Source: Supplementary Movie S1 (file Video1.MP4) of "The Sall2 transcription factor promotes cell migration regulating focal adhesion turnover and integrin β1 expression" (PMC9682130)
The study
The authors compare SV40 large T-immortalized mouse embryonic fibroblasts (iMEFs) from Sall2 wild-type and Sall2 knockout embryos, to test whether the transcription factor Sall2 has a role in cell migration.

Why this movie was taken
It is one of a pair of time-lapse films (S1 and S2) of an in vitro wound healing assay, covering the two genotypes. The caption and frames do not say which genotype is shown here; Sall2 wild-type is possible from the usual order, but this is unsure. In the assay, cells are grown on fibronectin, serum-starved overnight and scratched with a pipette tip. Single panel, grey transmitted-light images (IncuCyte S3), with no fluorescent marker. An orange outline runs along the wound edges in the first frame; the paper does not explain it. One image every 30 min; printed clock from 0 h to 19 h 30 min. Scale bar 1.00 mm; field 4.34 x 3.25 mm.

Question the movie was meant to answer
How do the cells and the scratched area change, if at all, over the filming period?

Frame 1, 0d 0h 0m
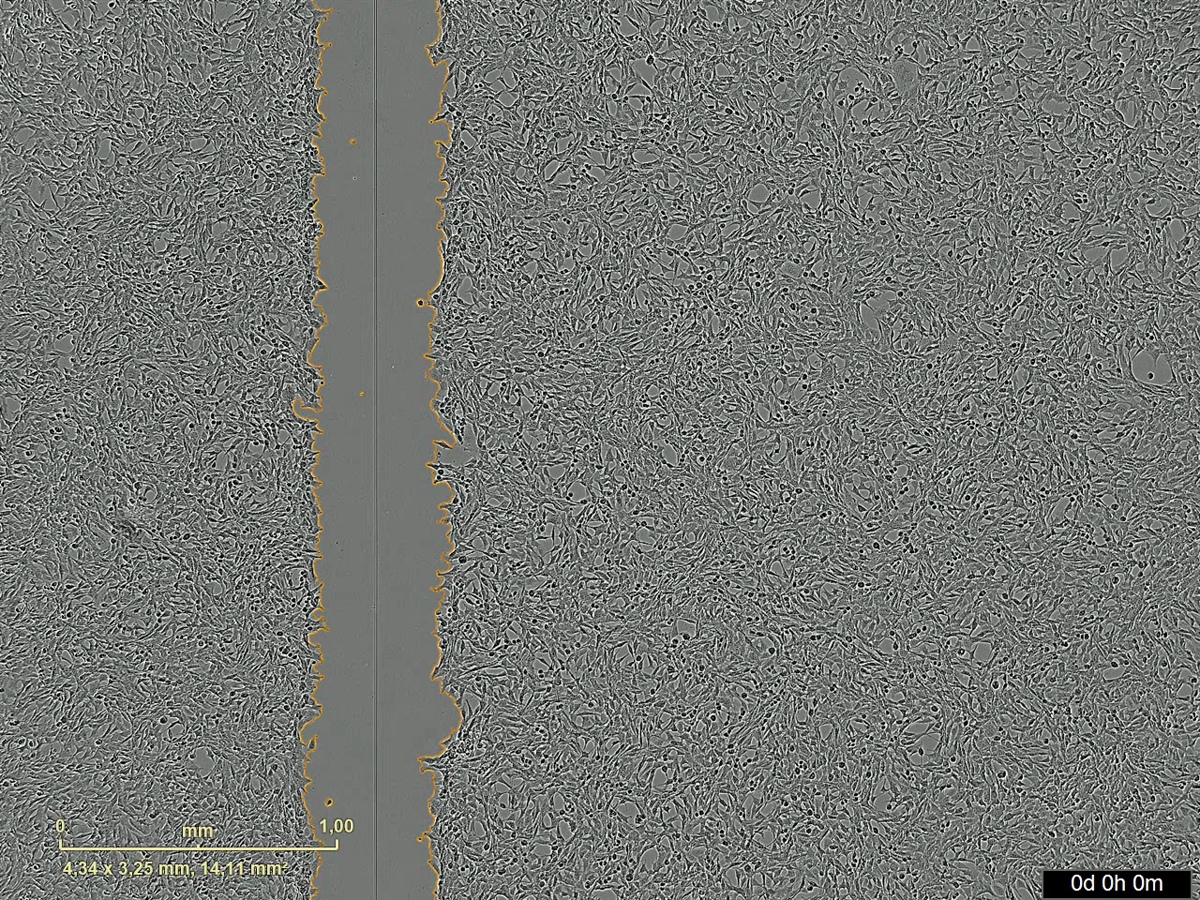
Immortalized mouse embryonic fibroblasts form this sheet: spindle-shaped mesenchymal cells that grip fibronectin through integrins and, unlike epithelial cells, are only loosely joined to one another. In other fibroblast work, a scratch frees the margin cells from contact on one side. Rac- and Arp2/3-driven actin then pushes a lamellipodium into the open space, new adhesions form beneath it, and myosin II draws the cell body and rear along. The experiment asks how well these cells do this, and whether Sall2, a transcription factor, influences it; the genotype shown here is not stated. Serum starvation should limit proliferation, so that closure mostly reports migration, although large T drives cells past normal cell-cycle brakes and some division remains possible.

At time zero the fibroblasts have been cleared from a strip about 0.4 to 0.45 mm wide, which holds only a few rounded cells or fragments. The margins are abrupt and slightly jagged, as expected where the tip tore cells away, and no front has yet advanced. Behind them the layer is dense but not sealed: elongated cells lie in locally aligned patches with small cell-free pockets between them, and scattered compact, rounded cells may be dividing, dying or poorly attached.

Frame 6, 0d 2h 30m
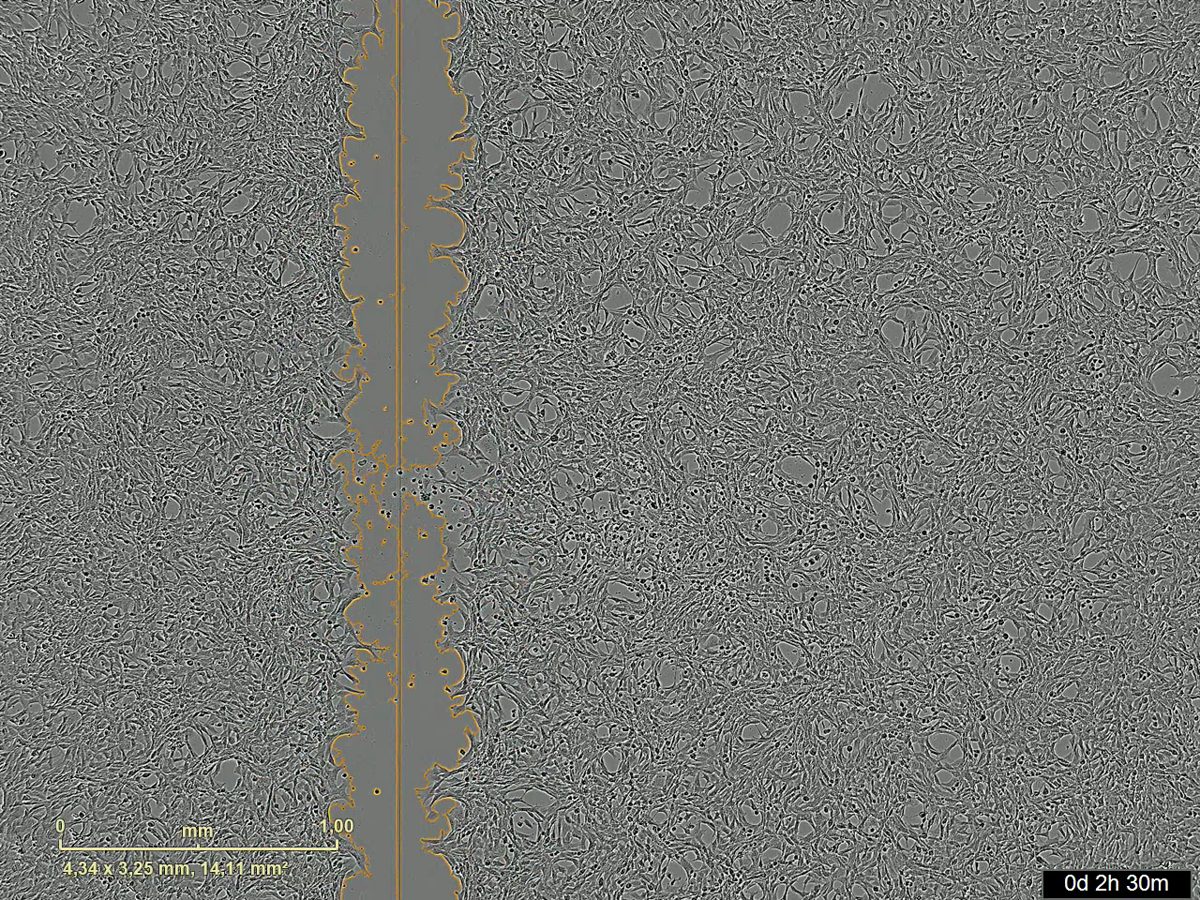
The fibroblasts at both margins have begun to invade the wound, but slowly and unevenly: the typical gap has narrowed from about 0.43 to 0.37 mm, or roughly 12 µm per hour at each margin. The fairly straight cut edges have become scalloped, with individual cells or small groups reaching out between concave bays. This fits loosely coupled mesenchymal cells polarizing at different times, probably by Rac-driven protrusion, while contractile neighbours stretch around the bays. Behind the front, cell-free pockets have become larger and rounder, bordered by aligned cells, so the layer is also rearranging, probably through contraction and local migration.

Rounded cells or fragments appear in the gap between 1 h 30 min and 2 h, then gather near mid-wound. In that same half hour the whole field jumps by about 0.12 mm, and the paired film jumps in the same way, so the plate was probably moved or jolted, lifting loose cells that then settled here instead of crawling from the margins. The outline now encircles this material and a line in the gap, so its bridge across the wound is not closure.

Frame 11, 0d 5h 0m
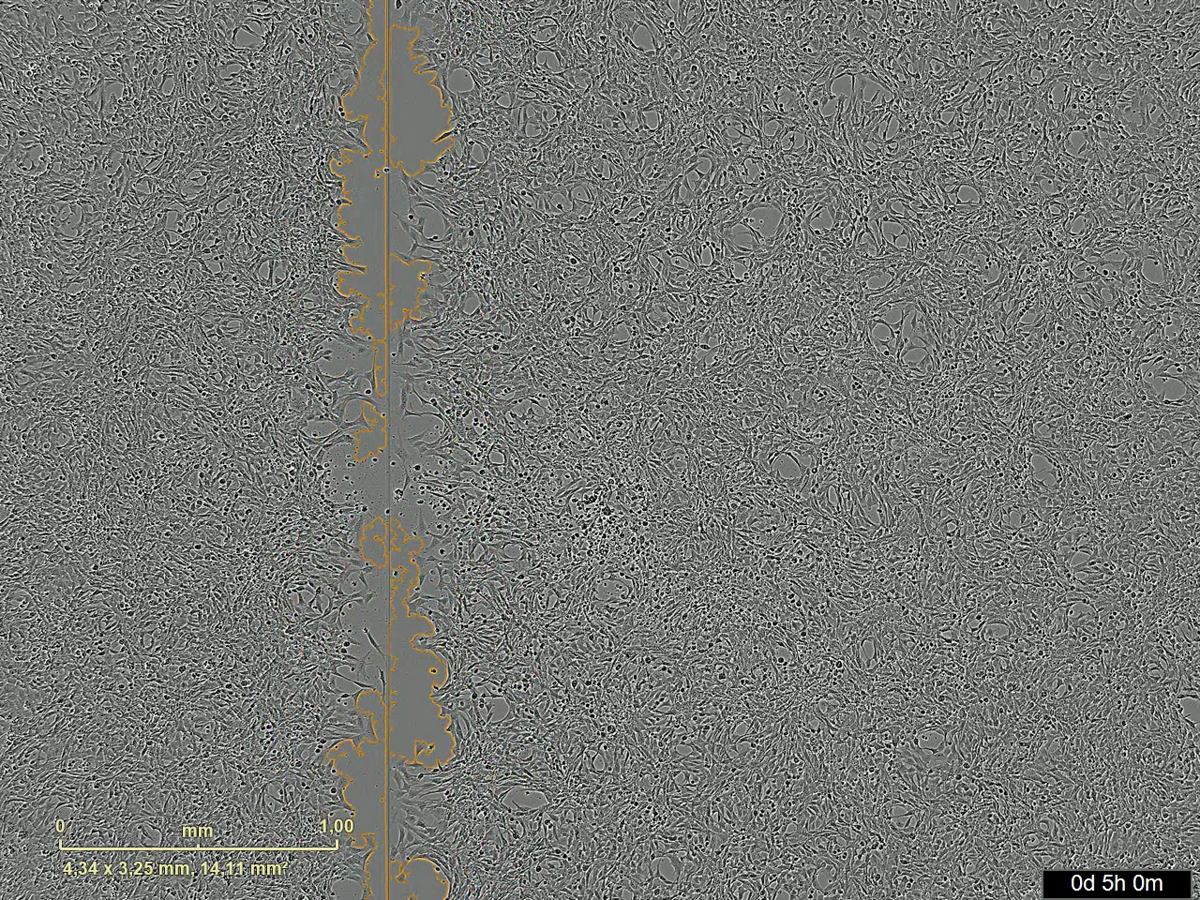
The fibroblasts have moved from scattered probing to real invasion, and the change comes at about 3 h: between 3 h and 5 h each margin advances on average near 33 µm per hour, against roughly 12 before 2 h 30 min. The two margins contribute about equally, although at any one place one side may lead. Individual cells now extend into the wound as long or broad, flattened forms; some reach close to its midline, while neighbouring bays remain 0.35-0.4 mm wide. The cells advance with gaps between them instead of as a continuous sheet, as expected where mesenchymal cells have weak junctions. In another wound assay, normal mouse fibroblasts moved at a similar 33 µm per hour and Rac1-deficient ones at only 6.5 (PMC3817791), which makes Rac-driven lamellipodia a likely motor here, though none is labelled. The delay probably reflects time to polarize and build adhesions. Spread, migrating cells account for this advance without requiring division.

Several pockets behind the front look smaller, so cells there are probably still moving too. The rounded material in the wound has been redistributed, and more lies over the layer to the right, supporting drift of loose cells or debris. The outline now omits stretches still largely cell-free, so it overstates closure.

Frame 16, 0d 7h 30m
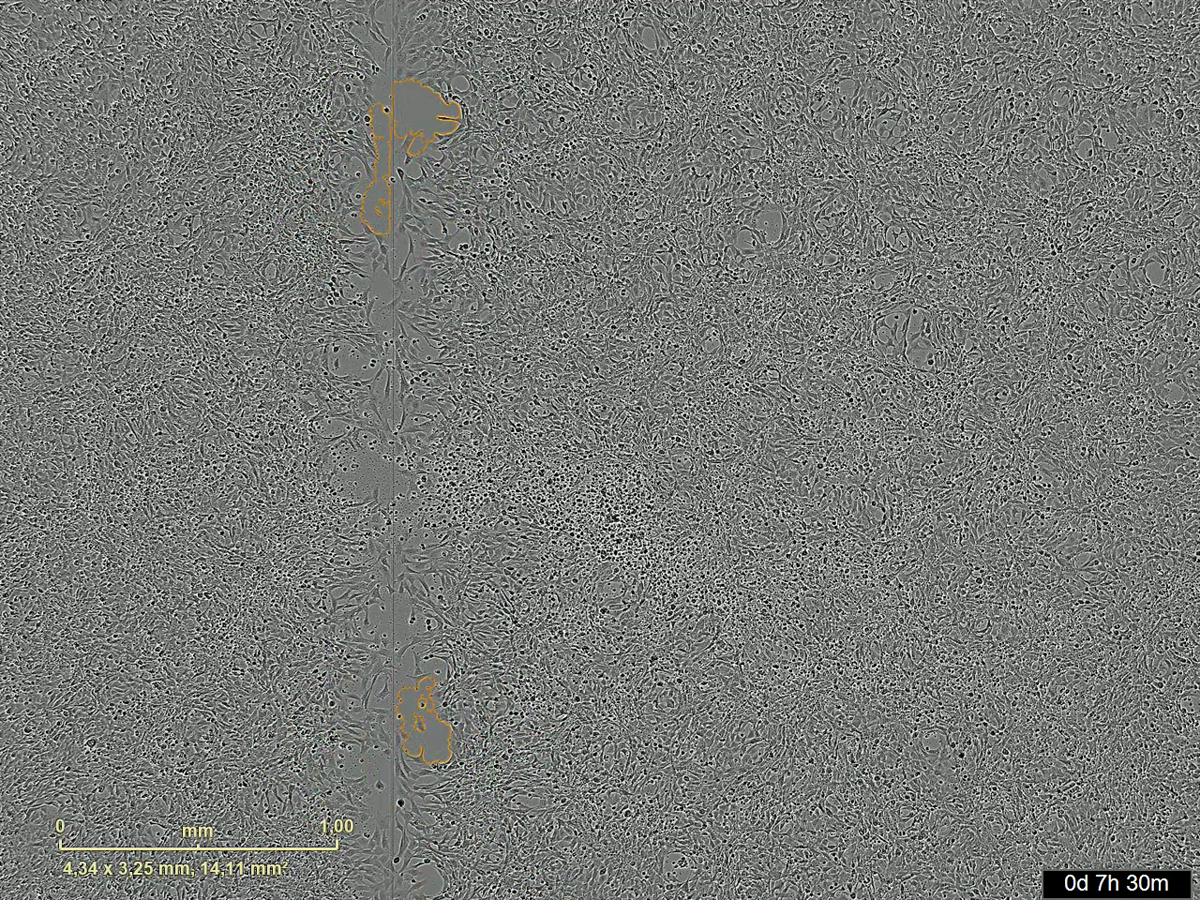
The fibroblasts have turned scattered invasion into a loose bridge across much of the wound, leaving only about an eighth of the original cell-free area. Long, flattened cells fan in from both margins, and by 7 h to 7 h 30 min some from opposite sides come close or overlap near the midline. Closure is patchy because the margin's shape matters: the deep concave rim of the upper bay hardly advances, staying about 0.2 mm from the midline, while the stretch just below it closes and cells crawl in from the bay's flanks. The bay is therefore still up to about 0.35 mm across. Cells along that rim lie parallel to it, so fewer probably point protrusions into the space. In epithelia, concave edges close by purse-string contraction and convex edges by crawling (PMC12527913); these loosely joined fibroblasts may lack an effective cable. Some midline cells lie parallel to the persistent line, which may be a groove left by the tip that guides them.

Behind the front, nearly all large pockets have shrunk or closed, so cells there are probably spreading and moving too. Rounded bodies become denser over the layer to the right of mid-wound; drifting dead or loose cells best explain this, though local rounding or division is possible. The outline now marks only two areas and still overstates closure.

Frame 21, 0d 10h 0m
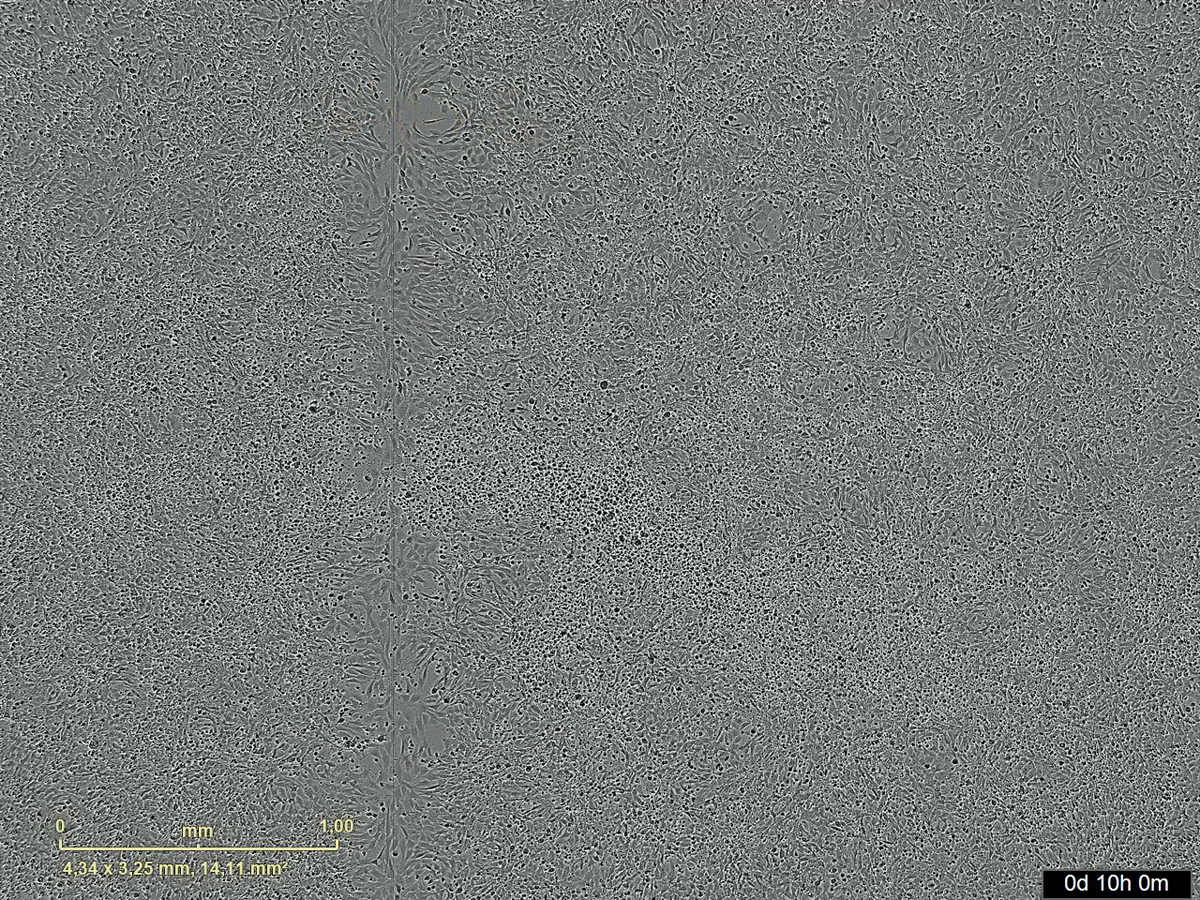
The fibroblasts have turned their loose bridge into near-complete coverage of the wound. Flattened cells now reach the midline from both sides along most of its length, and about 1% of the original open area remains. The main clear opening is the upper bay, reduced from about 0.35 mm to roughly 0.15-0.2 mm across as flank cells close round it and its stalled rim finally gives way after about 8 h. The lower bay shrinks faster but is still plainly open at 9 h, and a small hole about 0.1 mm wide remains at 10 h. The outline is gone by 10 h, slightly ahead of true closure.

Cells in the former gap are broader and sparser than those behind, many pointing across the wound, so spreading and migration still account for closure without requiring division. At the midline, more cells lie along the persistent line, strengthening the case for contact guidance by a groove.

Rounded bodies now cover much more of the layer, including parts left of the wound. The densest field starts just right of mid-wound, beside the place where loose cells first gathered, and spreads outward from there. That pattern favours loose cells collecting under fluid motion; local rounding through death, detachment or division could still feed it.

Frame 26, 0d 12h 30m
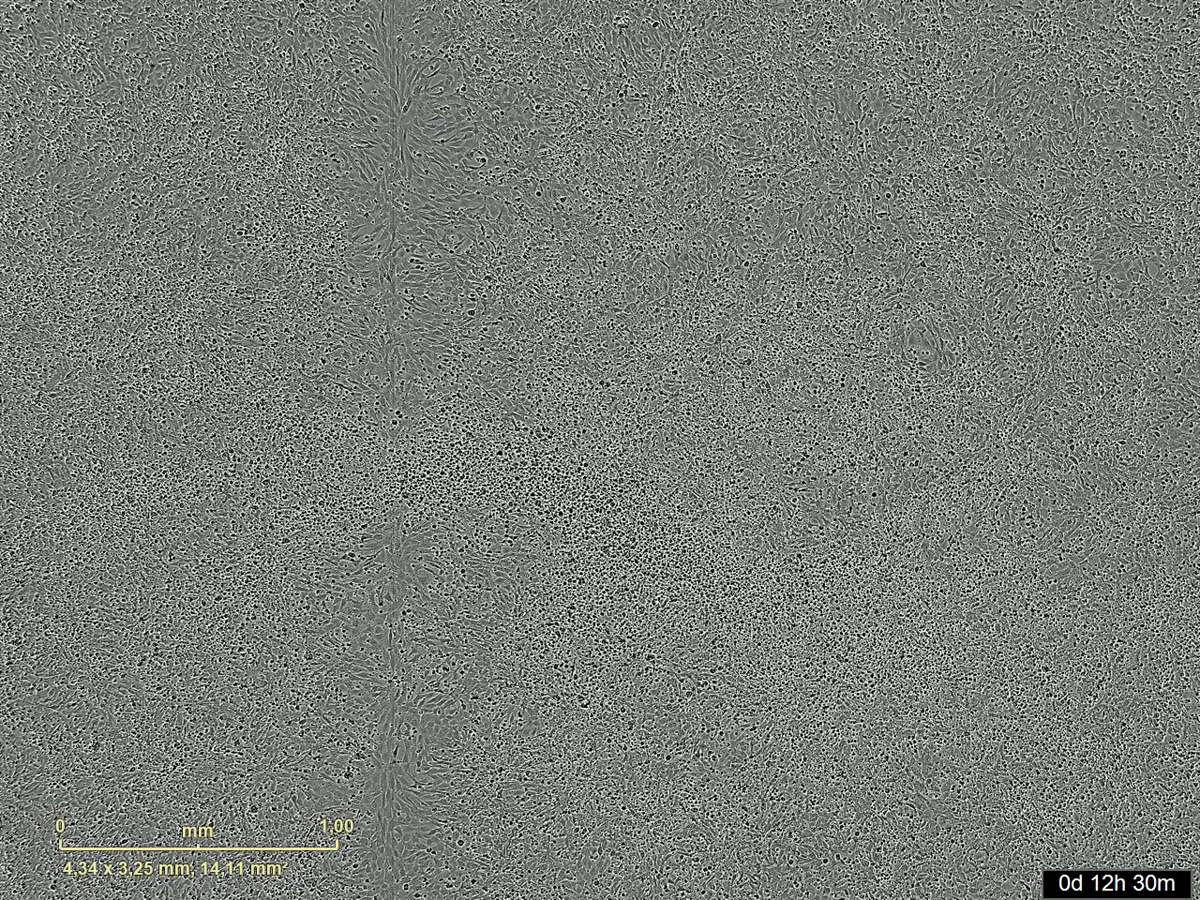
The fibroblasts have now closed the last clear openings, the lower one by about 11 h and the upper bay by about 12 h, and are shifting from invading the wound to packing it. Cells from around the upper bay have spread into it, and by 12 h 30 min they form a fan of elongated cells converging on the midline, with only narrow slits between them. The former gap is still recognizable as a strip of flatter, more loosely packed cells, so coverage has come before density recovers. Cells meeting there probably lose free space for lamellipodia, and contact inhibition of locomotion, first described in chick heart fibroblasts (PMC4509518), would slow them; speed cannot be measured here. Midline cells still follow the persistent line, consistent with contact guidance.

Compact, rounded bodies become steadily denser over the layer and now obscure the middle stretch of the former wound, while the larger dark clumps spread out. Their dense field extends in branches from right of mid-wound across to the left side, crossing the former gap without regard to it. That fits loose cells settling over the layer more than rounding confined to crowded regions; death and large T-driven division cannot be separated without markers as their source.

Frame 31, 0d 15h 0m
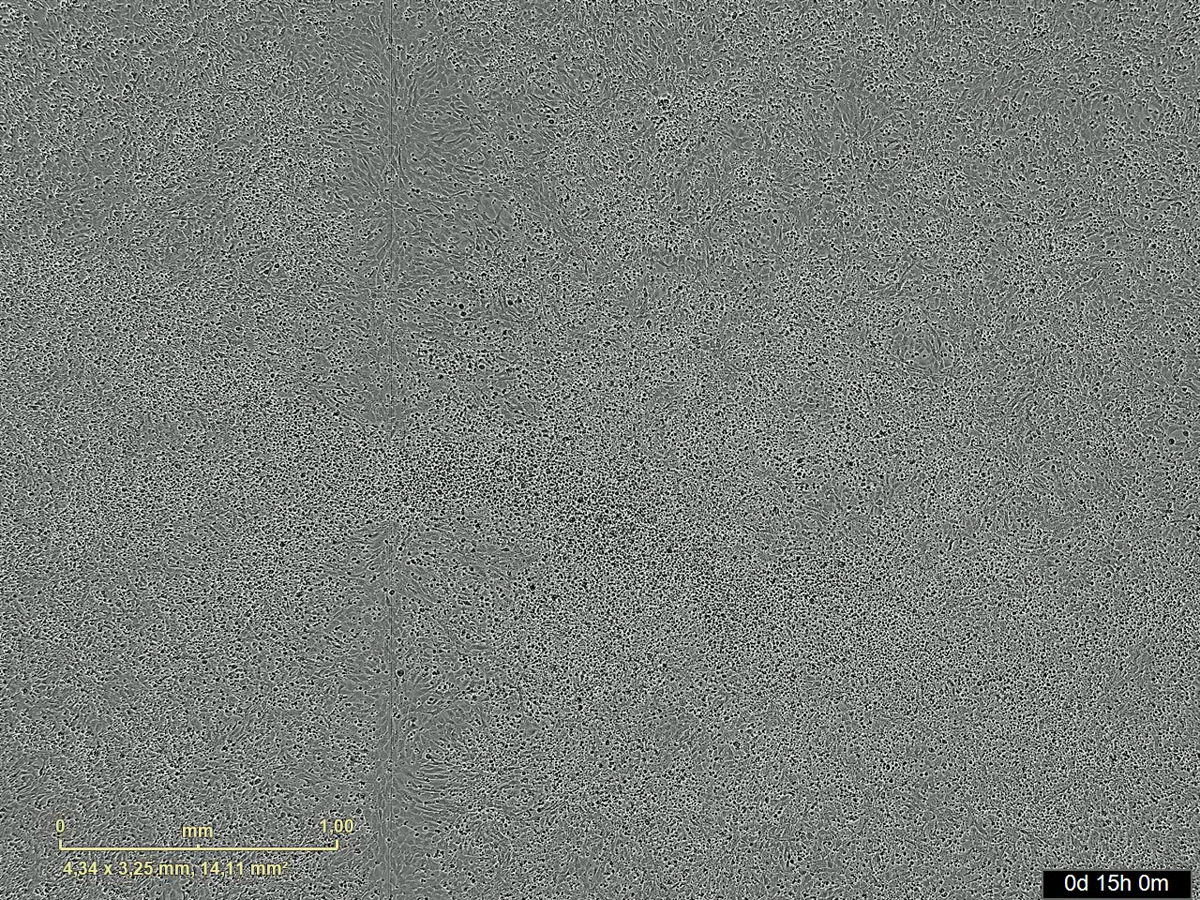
The fibroblasts are now consolidating a wound that was already covered, and change is slower than during invasion. In the former upper bay, the narrow slits have mostly disappeared and the fan is loosening: many cells, especially right of the midline, are shorter and more polygonal than at 12 h 30 min, and neighbours share a direction less strongly. Elongated migrating cells are probably rounding out their outlines as contacts surround them and no free edge keeps them polarized, though contact inhibition remains an inference. A strip of flatter, sparser cells still marks the scratch at 15 h, so density recovers slowly, as expected if cells enter mainly by migration from the sides. The thin, straight midline persists beneath the covered region, favouring a groove in the substrate over a seam made by the cells.

Away from the wound, aligned patches and a swirl of elongated cells largely hold their places, so the layer is not flowing as a whole. Compact, rounded bodies stay dense from the middle of the former wound across the layer to its right, while the darkest clumps shift back and forth, as loose material would. Mitotic rounding usually lasts about an hour, so division alone is unlikely to explain such a lasting field; settling of loose cells, fed by detachment or death, is more likely.

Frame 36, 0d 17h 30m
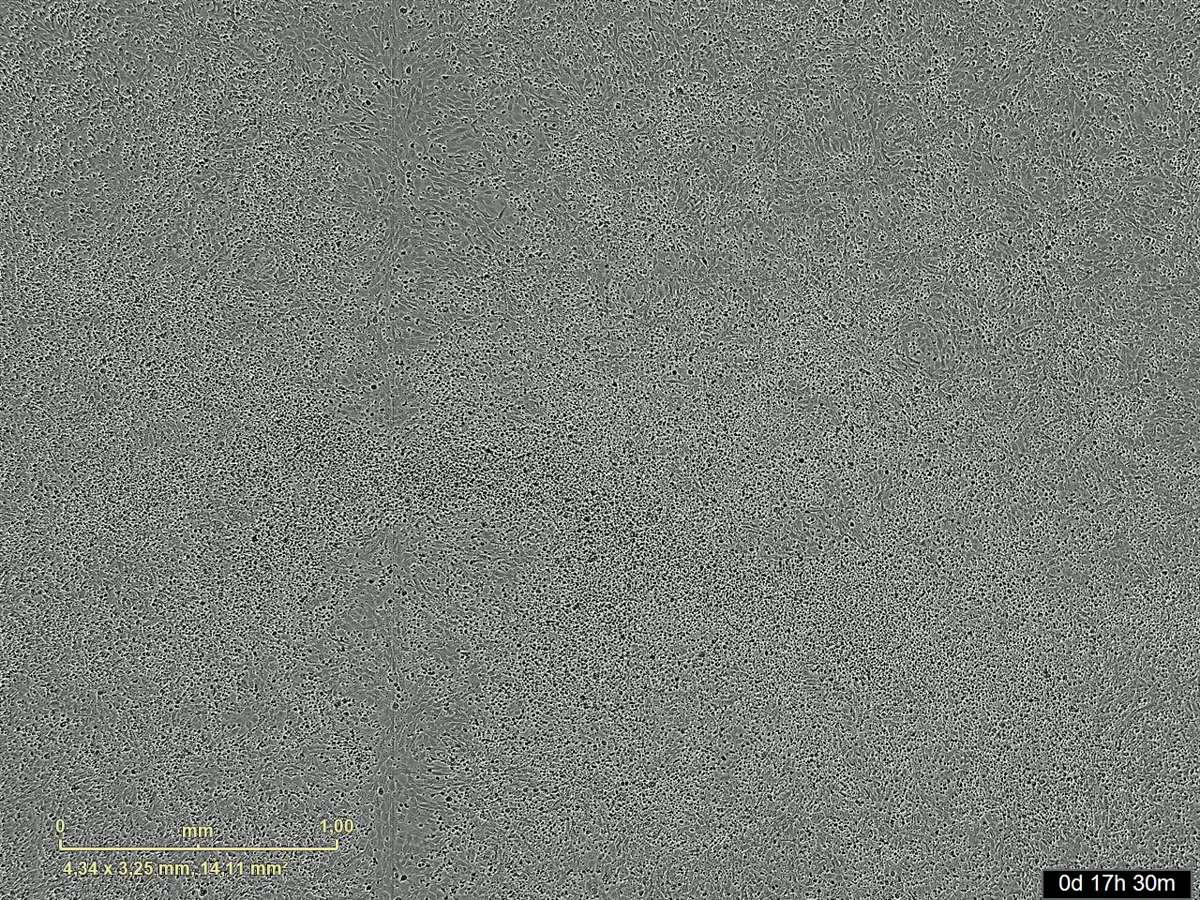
The fibroblasts keep the wound covered, and I see no clear further gain in density over this interval, but they are still changing shape. In the upper former gap the cells are less elongated than at 15 h and point across the wound less consistently, as expected when migratory polarity relaxes with no space left to enter. The strip of flatter, more widely spaced cells is still recognizable along the upper and lower former wound at 17 h 30 min, so recovery of density is very slow or has stalled. Without a free edge there is little to direct cells inward, and serum starvation probably limits refilling by division; cells may still move locally, since tracks cannot be followed in so dense a layer. The swirl and aligned patches to the right persist, again arguing against flow of the whole layer.

Compact, rounded bodies remain abundant, especially to the lower right, but have nearly stopped increasing over the layer. Their darkest clumps disperse and regroup, now also appearing left of the former wound. Crossing the midline while the attached layer holds its pattern supports loose cells lying on top, though viability and origin remain unknown.

